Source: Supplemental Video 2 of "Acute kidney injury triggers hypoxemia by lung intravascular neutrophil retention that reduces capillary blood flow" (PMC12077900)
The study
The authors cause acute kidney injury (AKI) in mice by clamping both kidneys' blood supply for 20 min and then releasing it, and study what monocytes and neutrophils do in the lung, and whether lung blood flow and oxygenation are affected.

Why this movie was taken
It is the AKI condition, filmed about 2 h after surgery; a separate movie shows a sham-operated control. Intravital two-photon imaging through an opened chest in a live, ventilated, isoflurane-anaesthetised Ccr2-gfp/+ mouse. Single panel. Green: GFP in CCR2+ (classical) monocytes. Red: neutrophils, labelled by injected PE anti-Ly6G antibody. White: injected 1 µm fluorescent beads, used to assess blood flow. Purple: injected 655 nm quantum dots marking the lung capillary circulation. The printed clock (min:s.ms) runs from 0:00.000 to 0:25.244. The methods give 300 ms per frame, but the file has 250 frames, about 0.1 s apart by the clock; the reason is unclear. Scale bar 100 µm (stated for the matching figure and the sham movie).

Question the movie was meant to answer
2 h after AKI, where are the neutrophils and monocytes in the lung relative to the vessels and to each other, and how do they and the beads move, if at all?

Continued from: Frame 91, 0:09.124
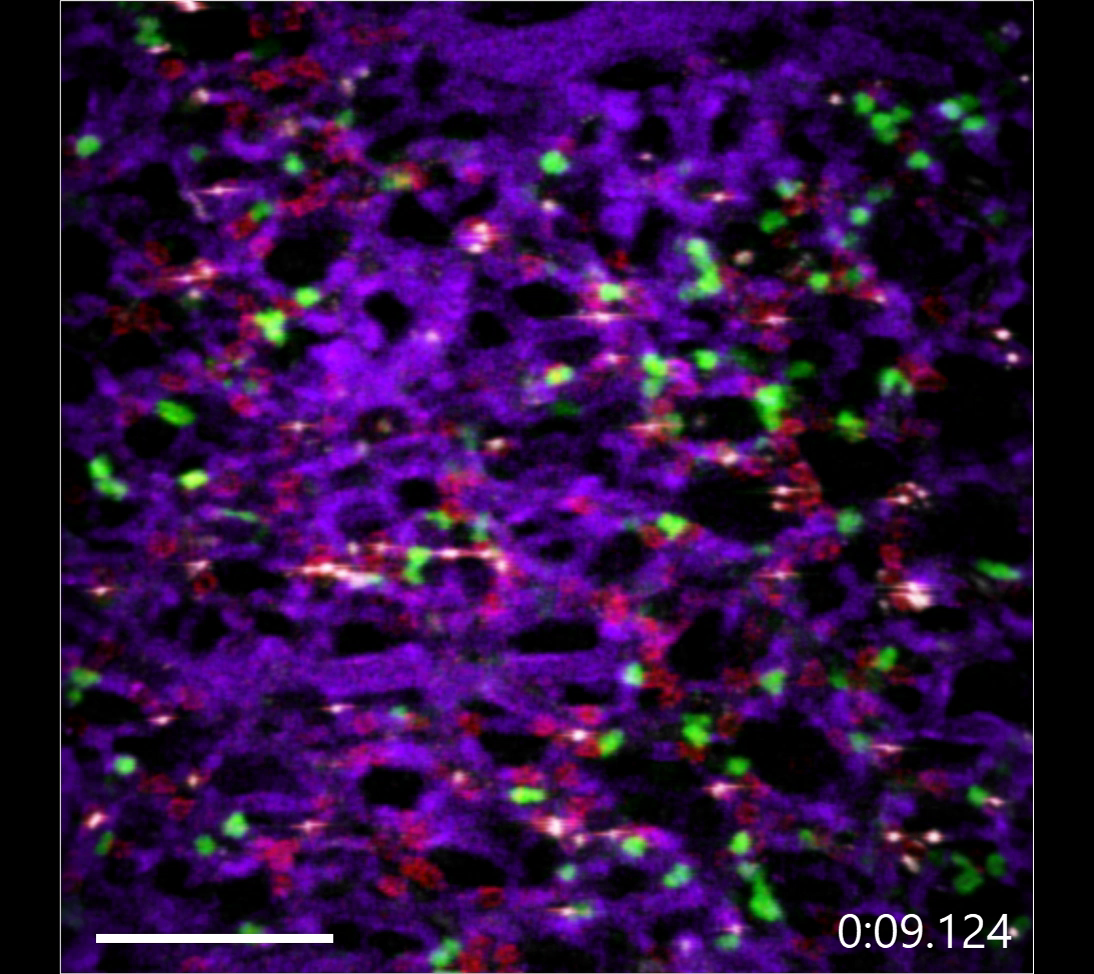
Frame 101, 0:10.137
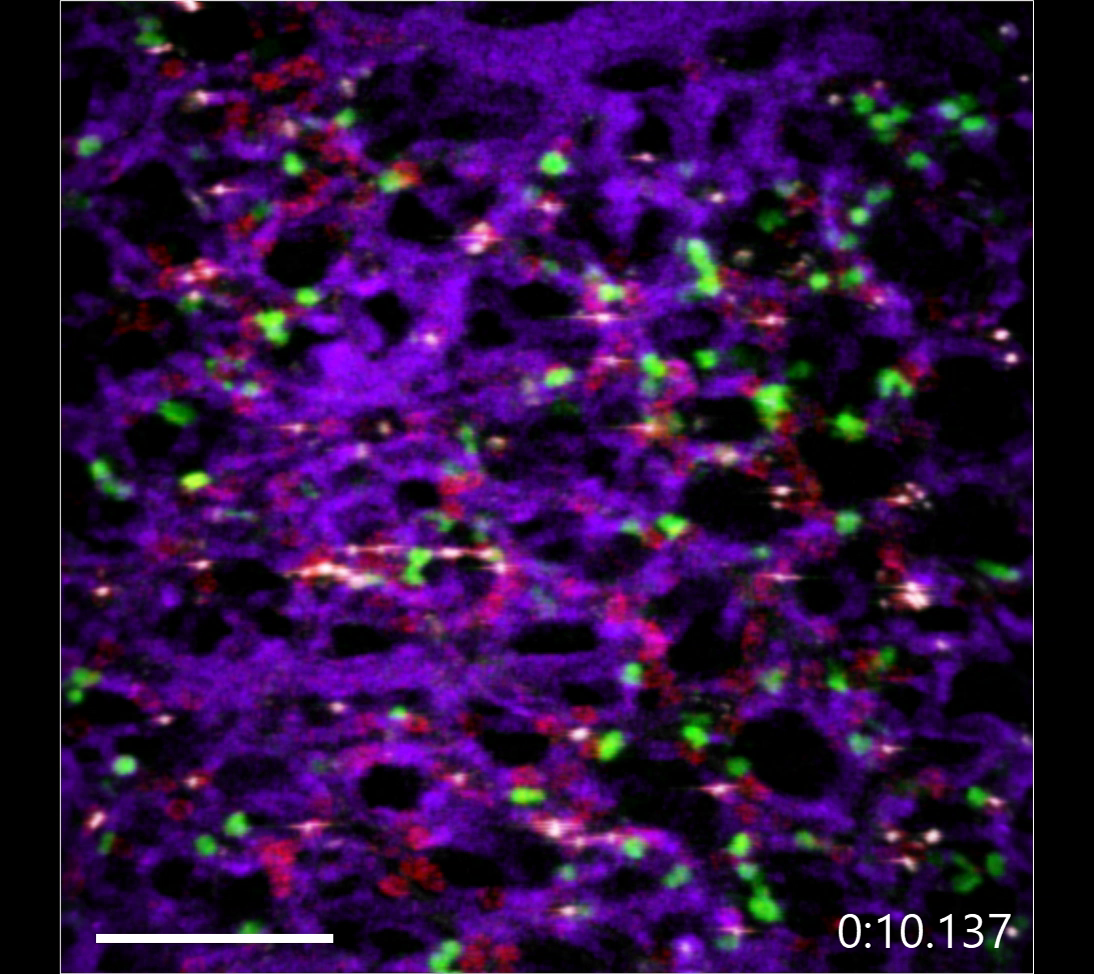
The capillary bed is still mostly holding its cells after ten seconds, but a neutrophil can be followed past the central row. It has been resting against one of two faint monocytes just above the row, so that their signals overlap. From about 0:09.2 it passes the second monocyte and by 0:09.428 lies beyond it, roughly 25 µm away; then it is gone. Both monocytes stay put. Neutrophils here are therefore not uniformly arrested, and blood probably still runs through a capillary right beside the held row.

The row keeps its beads and bent monocyte, and beads elsewhere largely stay at their sites. Blood takes from under one second to over ten to cross lung capillaries, depending on where and how it is measured (PMC7145899), so ten seconds alone would not show abnormal slowing. These beads, however, have not advanced at all, which implies that they are held. The dim haze between the row and the broad vessel flickers, so it does not establish flow there.

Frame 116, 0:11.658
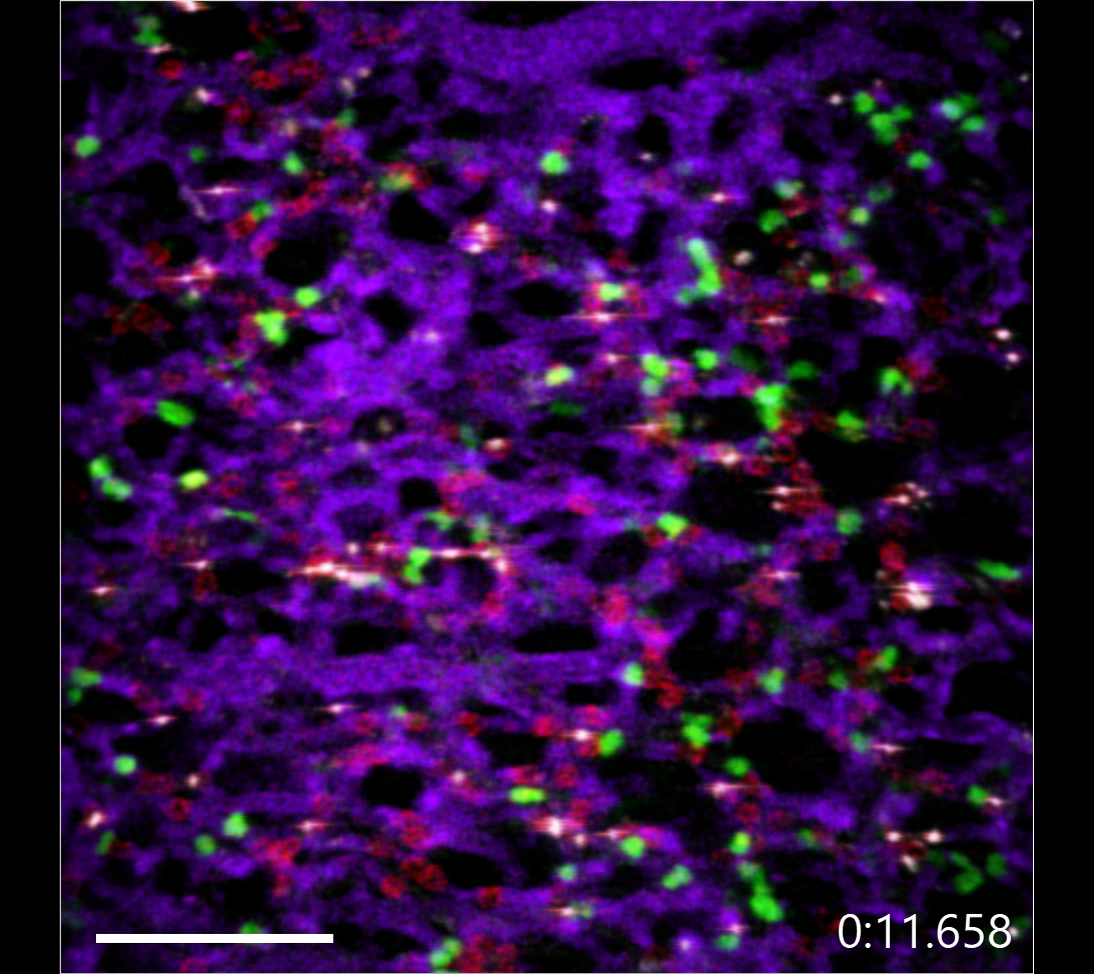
The capillary bed keeps its leukocytes in place for another 1.5 s, while a bead-like signal runs along the upper side of the central row. It lies near the row's left end at about 0:11.1-0:11.25, becomes a streak at 0:11.354 and reaches a faint monocyte above the row by 0:11.456, some 40 µm on; it then disappears. This is probably a bead carried by blood, though it is too brief to identify with confidence. A lumen beside the row therefore seems open, and the held beads nearby are not still simply because all local flow has stopped.

The two faint monocytes above the row stay at their sites. They and other dim cells brighten and fade about every 0.23 s. Such recurrence at fixed places points to cyclic lung motion through the optical plane, perhaps the heartbeat, although frame timing could distort the apparent rate. The row's neutrophils, beads and monocyte remain together, so tissue motion has not dislodged them.

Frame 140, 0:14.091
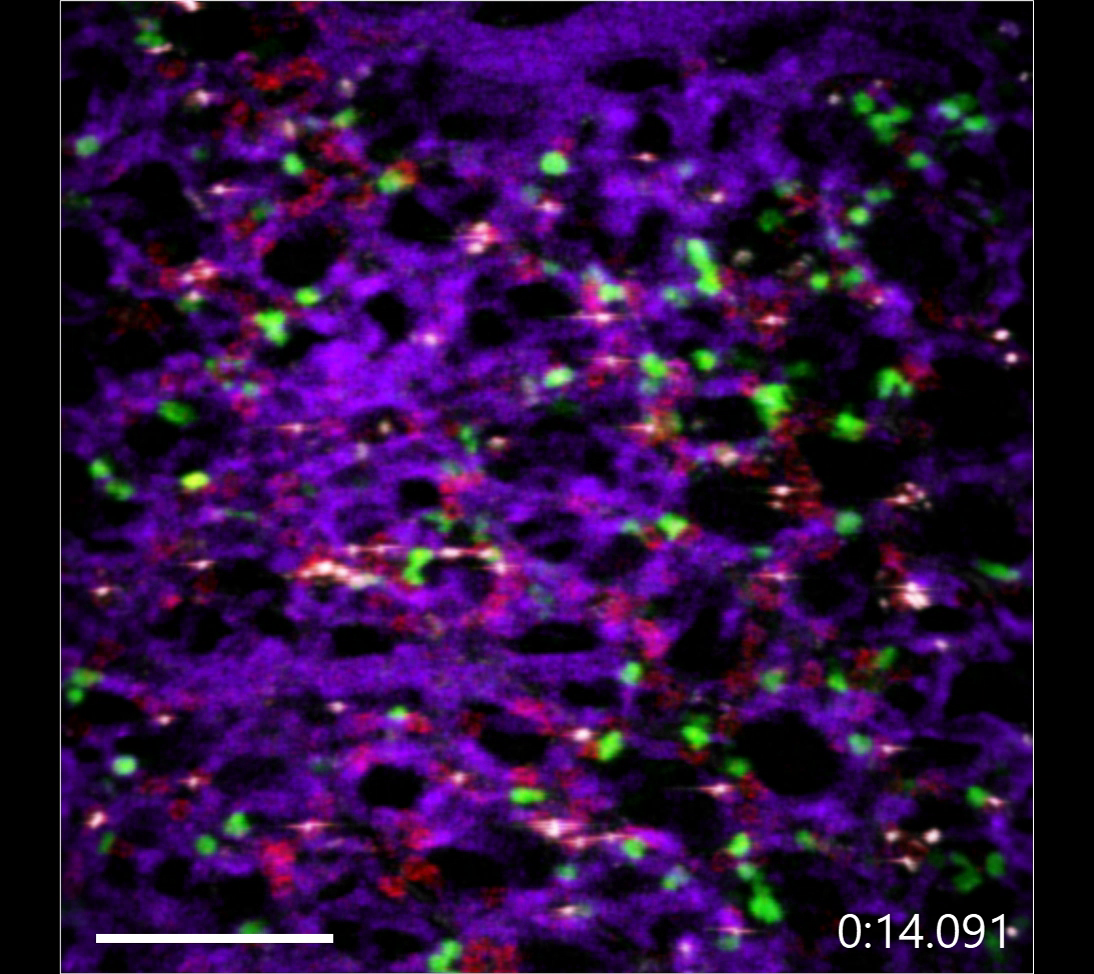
The capillary bed holds most of its neutrophils, monocytes and beads for another 2.4 s, but one monocyte is slowly working free. Above and right of the central row, a pale monocyte that was partly hidden beside a bright stationary pair becomes rounder and more distinct. Its visible part shifts about 5 µm away from them. That slow slide could be active crawling, squeezing under pressure or both. No similar drift affects its neighbours, so focus alone is an unlikely cause.

At 0:13.990-0:14.091 a neutrophil appears at the margin of the broad vessel below the row and moves about 9 µm in 0.1 s, too fast for crawling. It was probably carried in by blood.

The central row of neutrophils and beads, with its bent monocyte, has now kept its arrangement for about 14 s. Lung capillaries form a richly interconnected mesh, so blood could probably detour around such a site. The two faint monocytes beside the row also remain; they only pulse in brightness.

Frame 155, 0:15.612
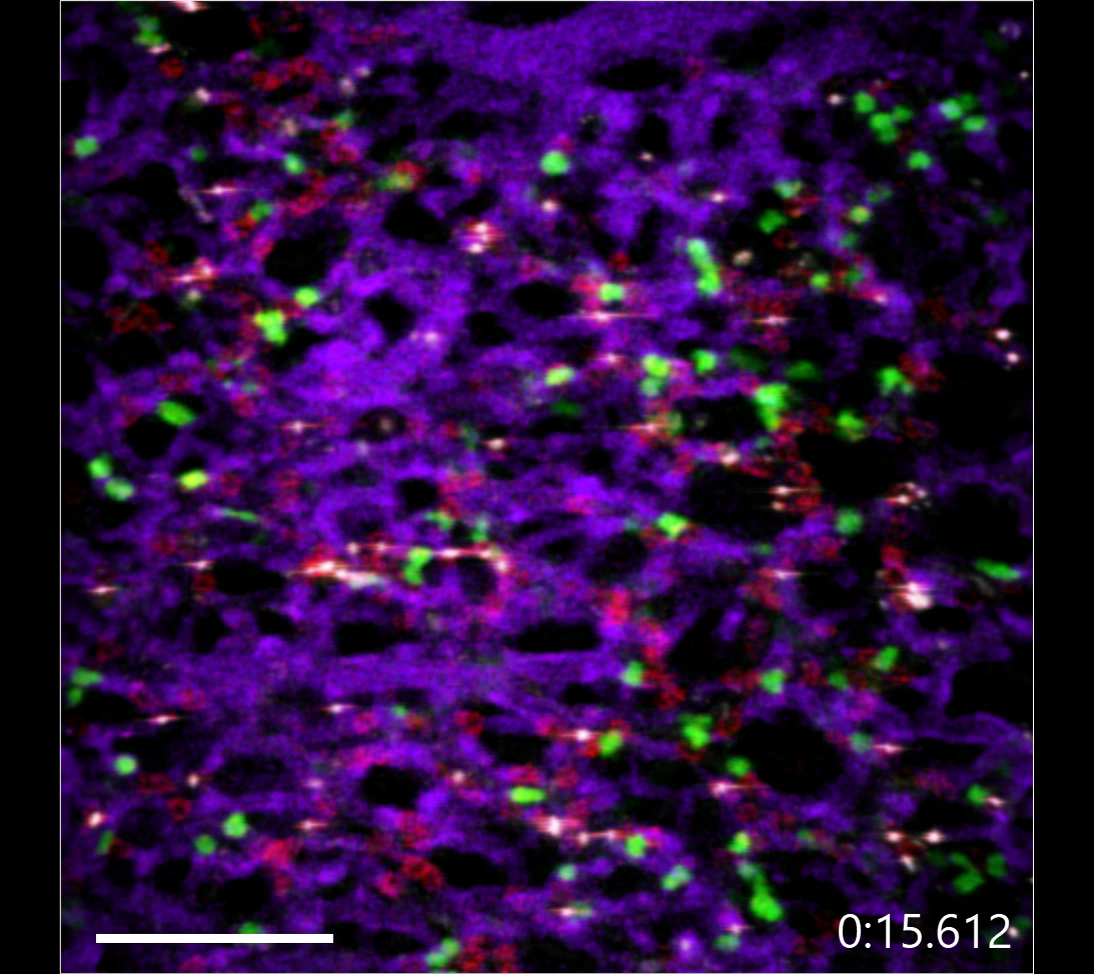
The capillary bed releases the monocyte that had been working free. From about 0:14.1 this cell moves away from the bright stationary pair above and right of the central row, stretches, and by 0:14.7 has gone roughly 9 µm. It pauses there, compact and bright, for about 0.6 s, then is gone by 0:15.410. The path is visible, so this is a cell moving through a capillary and not a change of focus. A slow start followed by abrupt loss fits a cell that squeezes through a tight segment and is then swept away, although the final step itself is not seen.

The neutrophil from the broad-vessel margin also travels on. It rounds an air space below the vessel by 0:14.396 and then disappears, so both leukocyte types can still pass.

The capillary bed otherwise holds nearly all its cells and beads, and retention in the central row now spans over 15 s. Its bent monocyte and the two faint monocytes beside it stay together.

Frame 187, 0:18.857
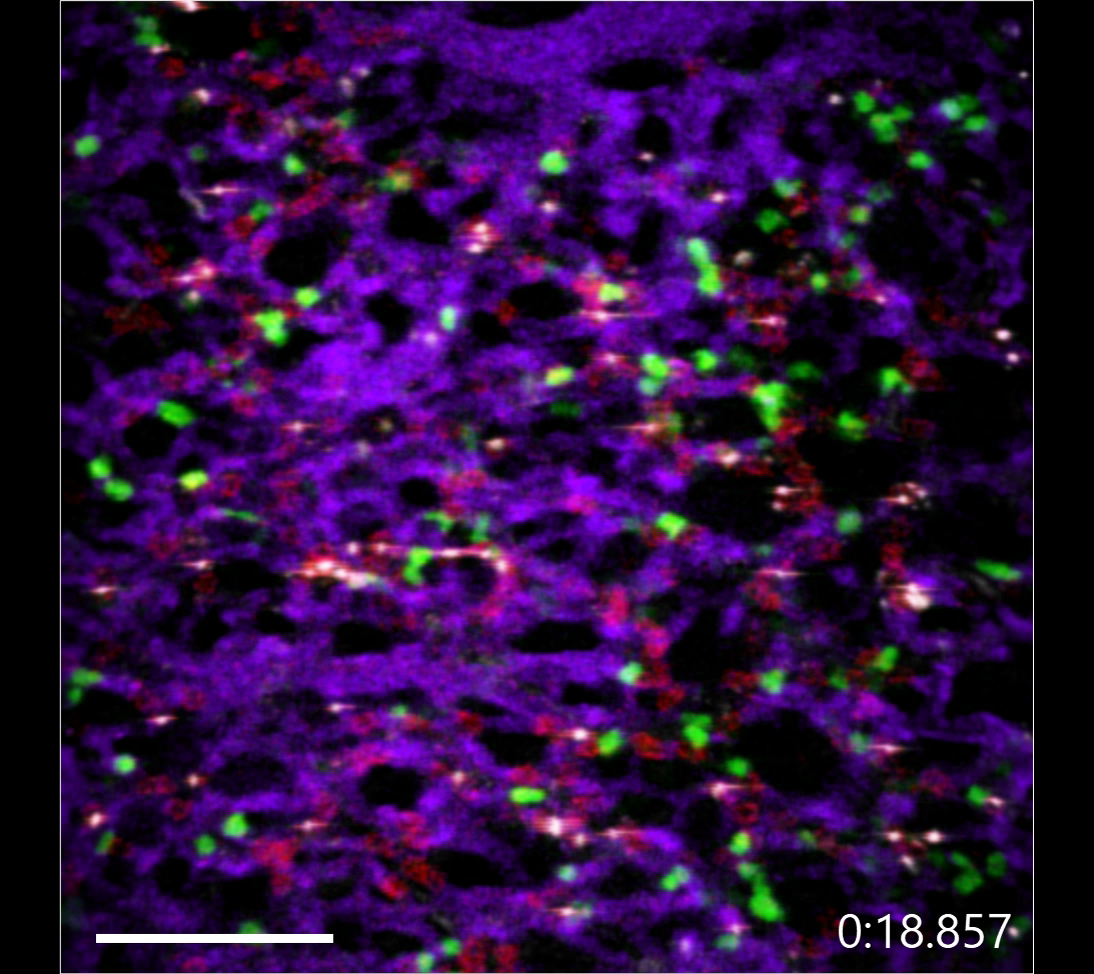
The capillary bed lets go of a monocyte it had held since the start, and then catches one that is probably the same cell a short way on. In the lower right, a monocyte that sat for 16 s beside neutrophils and beads stretches and vanishes at 0:16.119. By 0:16.221 a paler monocyte lies roughly 35 µm away, just beyond a stationary monocyte pair, and stays. Such a jump needs blood flow, and shows that arrest lasting many seconds can still be reversible.

Blood then delivers another monocyte to the plasma-rich stretch left of centre. It is first visible at 0:18.451, travels about 40 µm in 0.3 s and slows beside the stationary bead, on the route taken after 0:06.589. A bead-like signal also rests on a stationary monocyte cluster in the upper left for about 0.4 s before 0:18.7.

A neutrophil comes into view about 25 µm from the newcomer, beside an air space. The central row keeps its neutrophils, beads and bent monocyte.

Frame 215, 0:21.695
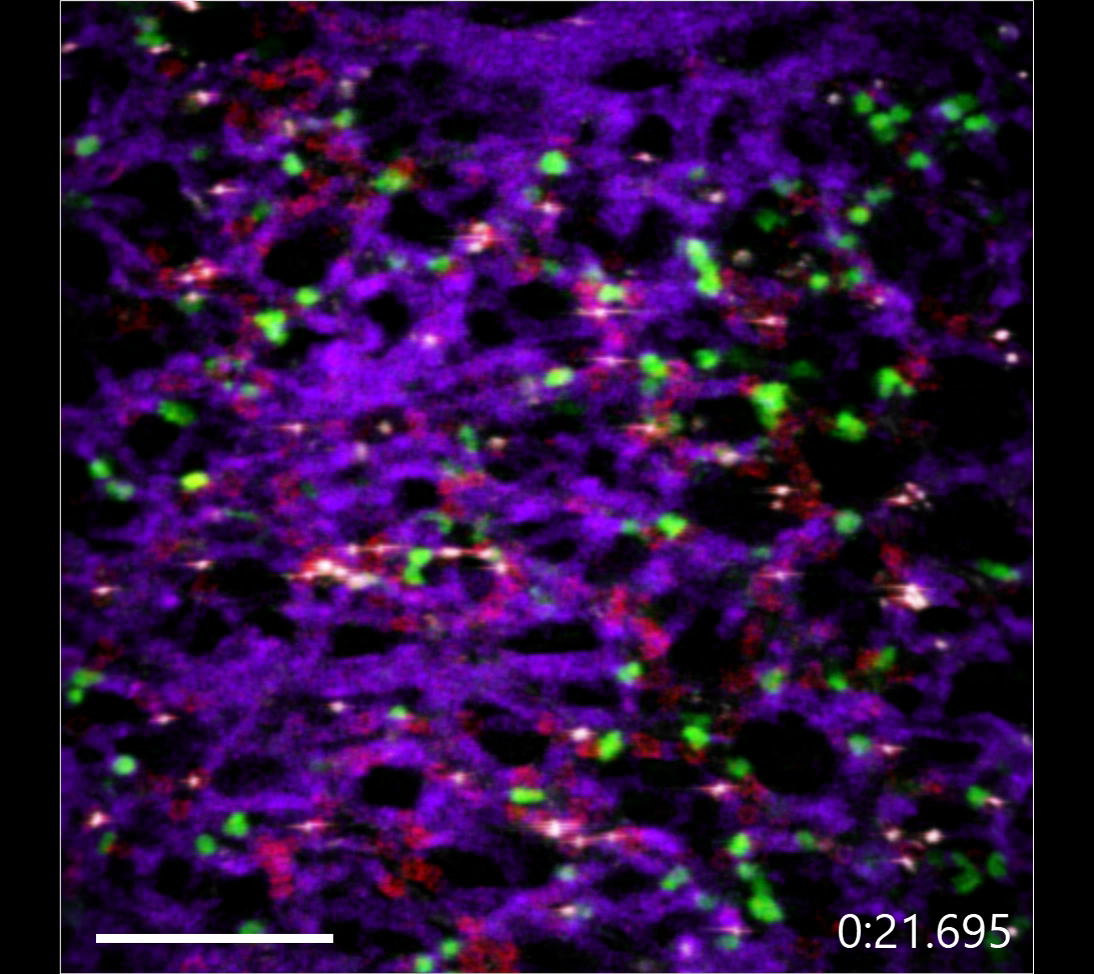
The capillary bed passes the newly arrived monocyte on and then receives two more along the same route. The first steps about 17 µm up the plasma-rich stretch by 0:19.059, hesitates near the neutrophil-bead cluster and is gone by 0:19.8. At 0:19.769 a pale, beaded streak about 30 µm long fills the stretch, and 0.1 s later two monocytes lie together there, so the streak was probably both cells arriving. One stops at the cluster by 0:20.073. The other edges about 10 µm around an air space until 0:20.7. Both then stay through 0:21.695, so this passage repeatedly slows monocytes without being closed.

A bead-like signal crosses the broad vessel below the central row at 0:19.059-0:19.465, slowing for about 0.1-0.2 s. The neutrophil beside the air space has gone by 0:18.958, and one appears about 40 µm on at 0:19.059, beside a stationary bead, where it deforms and remains. The central row remains held for nearly 22 s.

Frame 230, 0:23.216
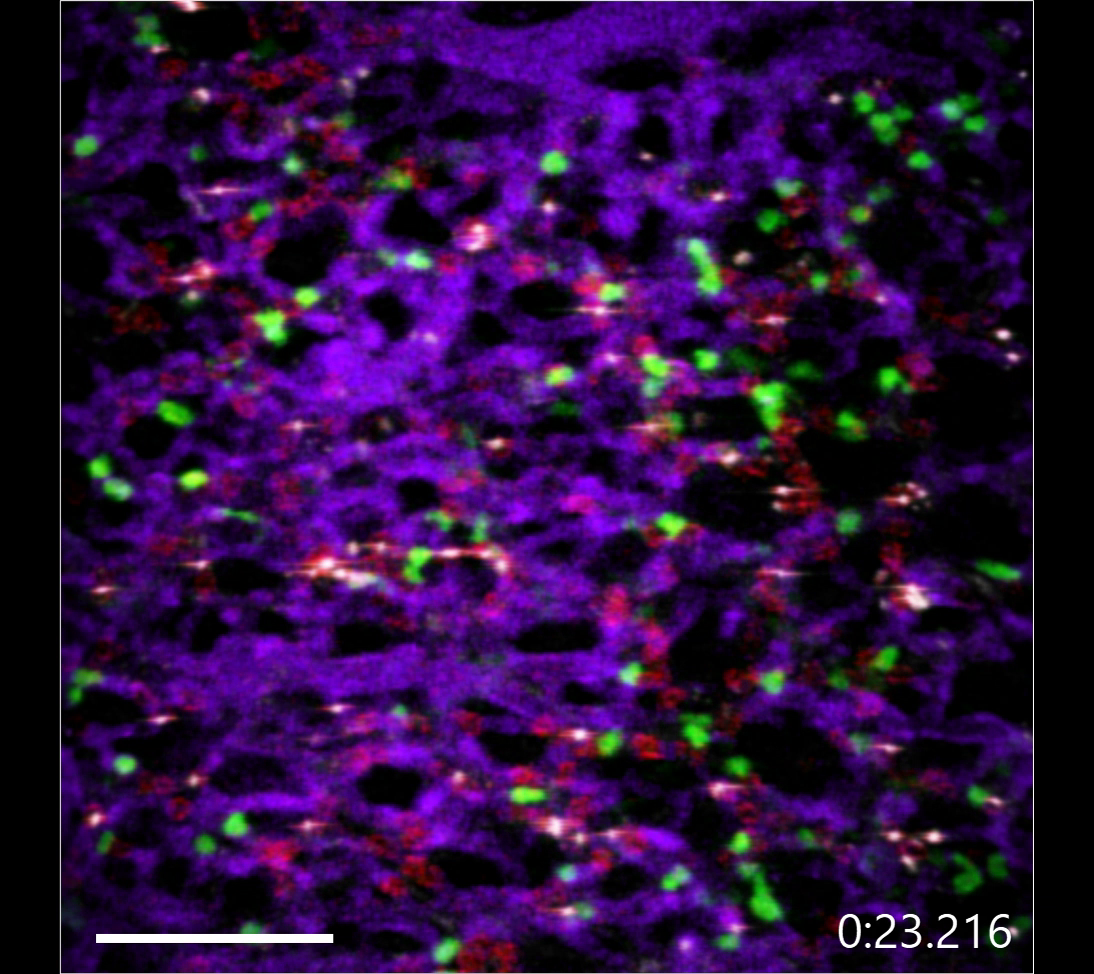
The capillary bed moves one of its two paused monocytes up against the other. The monocyte at the neutrophil-bead cluster left of centre has held for about 2.7 s since it arrived, creeping only some 5 µm. At 0:22.912 it lurches about 5 µm farther, looks paler and stretched, and its outline merges with that of the leading monocyte, which has not moved. The step is within 0.1 s, so pressure probably freed it from a tight spot, and the cell ahead or a narrowing then stopped it. Either way, this passage holds monocytes for seconds rather than letting them run, and cells can queue in it.

A neutrophil that entered the narrow gap between a stationary bead and a stationary monocyte, above the central row, has squeezed on until it lies against that monocyte. Cells of both types can thus end up together in one tight passage, although depth cannot be checked.

The central row keeps its neutrophils, beads and bent monocyte beyond 23 s, and the faint monocytes beside it persist.

